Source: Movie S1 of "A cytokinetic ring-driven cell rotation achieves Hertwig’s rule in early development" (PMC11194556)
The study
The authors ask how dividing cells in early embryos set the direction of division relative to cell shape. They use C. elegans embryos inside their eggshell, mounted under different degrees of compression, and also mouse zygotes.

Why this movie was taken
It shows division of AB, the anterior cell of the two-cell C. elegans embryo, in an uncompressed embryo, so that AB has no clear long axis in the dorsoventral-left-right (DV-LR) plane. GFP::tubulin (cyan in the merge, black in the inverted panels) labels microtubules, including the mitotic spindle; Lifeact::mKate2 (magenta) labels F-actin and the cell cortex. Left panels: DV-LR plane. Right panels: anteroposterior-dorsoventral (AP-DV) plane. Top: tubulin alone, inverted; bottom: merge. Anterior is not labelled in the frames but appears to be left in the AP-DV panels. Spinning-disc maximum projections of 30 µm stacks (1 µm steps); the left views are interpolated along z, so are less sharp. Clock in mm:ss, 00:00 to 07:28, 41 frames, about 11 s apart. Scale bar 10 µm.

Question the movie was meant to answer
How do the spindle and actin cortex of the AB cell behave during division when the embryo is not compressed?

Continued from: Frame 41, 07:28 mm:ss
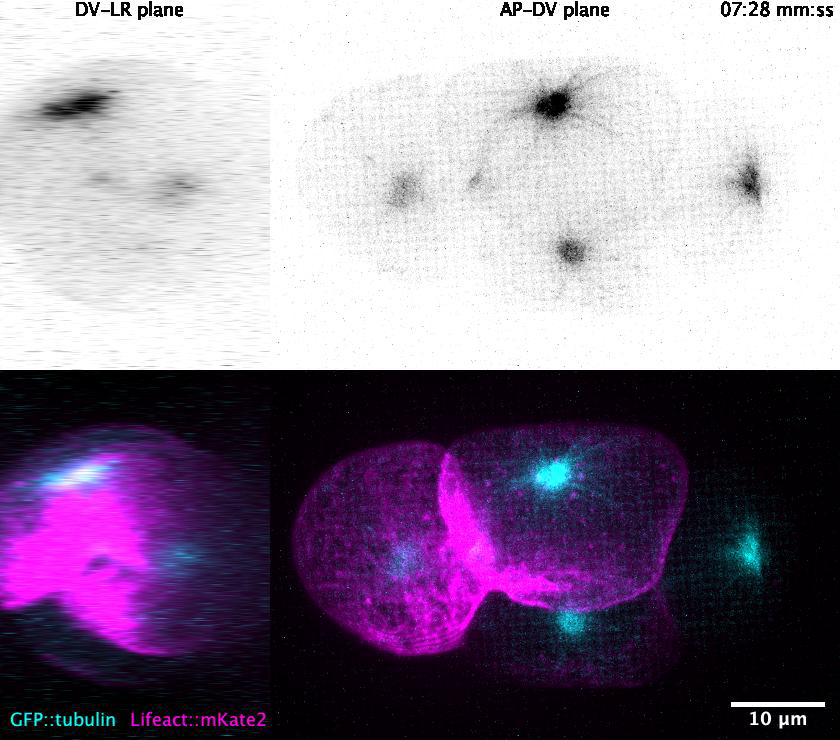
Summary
The embryo divides AB by pairing a microtubule spindle, positioned by astral pulling, with an actomyosin cortex that rotates, flows and builds the contractile ring. By 00:00 AB's poles already lie mostly across the AP axis. The axis swings about 20° in the DV-LR plane by 00:56 while the near-side cortex drifts about 2 µm the same way; both then stop, and the axis settles nearly along LR by 02:48. The poles draw together around 02:00–02:25, probably at envelope breakdown, then separate slowly from 02:48 and fast from about 03:55, in anaphase. From 03:32 to 04:28 AB's cortex slides about 5 µm along DV as a unit, and the axis tilts with it. Surface actin then streams toward the equator, and a furrow appears at 04:51. While the ring closes, the axis skews strongly toward AP and turns from about 14° to nearly 40° in the DV-LR plane, slowing after 06:32. By 07:28 the opening is a slit with a probable early midbody, and AB's posterior daughter lies over P1. P1 meanwhile rotates its centrosome pair onto the AP axis by 02:25, elongates and rocks its spindle from about 04:28, and has probably begun furrowing by the end.

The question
The movie answers this largely, for one embryo. Without a clear DV-LR long axis, AB's spindle does not keep one angle: it swings early, stays near LR before anaphase, tilts by about 15° during elongation (03:55–04:17), then turns about 25° more during ring closure (05:02–06:32) and nearly settles. The cortex makes two kinds of movement: rotation about the AP axis before furrowing (03:32–04:28), with both halves together, and convergent flow into an eccentrically closing ring afterwards (from 04:28). Early swing and anaphase tilt coincide with cortex rotation in the same direction, but the brief tip at 03:21 occurs with the cortex still, so spindle and cortex are not rigidly coupled. Shape in this plane is therefore not required for turning. In the companion movie of a compressed embryo, the axis starts about 30° from LR and comes to lie close to the long DV axis before the furrow is deep; here it stops obliquely. That contrast suggests shape guides where turning ends, but needs many embryos. One movie cannot separate ring-driven rotation, chiral flow and contact with P1.

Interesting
1. AB's ring closes eccentrically: one DV margin furrows first and advances most (04:51–06:32), and the side facing P1 lags. Earlier work found that this depends on contact with P1, which impedes ring-directed flow [PMC10709429]. The asymmetry is clear; whether it also biases the axis is a guess. Isolate AB, or make its ring eccentric with an adhesive bead, and measure how far the axis still turns.

2. AB's whole cortex rotates before any furrow is visible, and the spindle tilts the same way (03:32–04:28). The motion and its timing are well supported; that the cortex drags the spindle is a guess. Inactivate myosin acutely at anaphase onset, or reduce LIN-5, and see whether tilt follows cortex or astral pulling. The later turn, about 25°, resembles the chiral skew of about 32° reported for uncompressed AB cells [PMC7394549], but its handedness cannot be assigned without knowing the viewing direction.

3. AB's posterior centrosome and P1's posterior one flatten late (06:32–07:28). Cortical pulling may spread or tear their outer material as the cells exit mitosis, as in the one-cell embryo, where GPR-1/2 loss removes most of the expansion [PMC5829501]. I am moderately sure for P1, less for AB because its flattening shows mainly in the interpolated view. Label SPD-5, with a tag that does not itself block flattening [PMC13643532], and reduce GPR-1/2 or dynein; flattening should weaken.

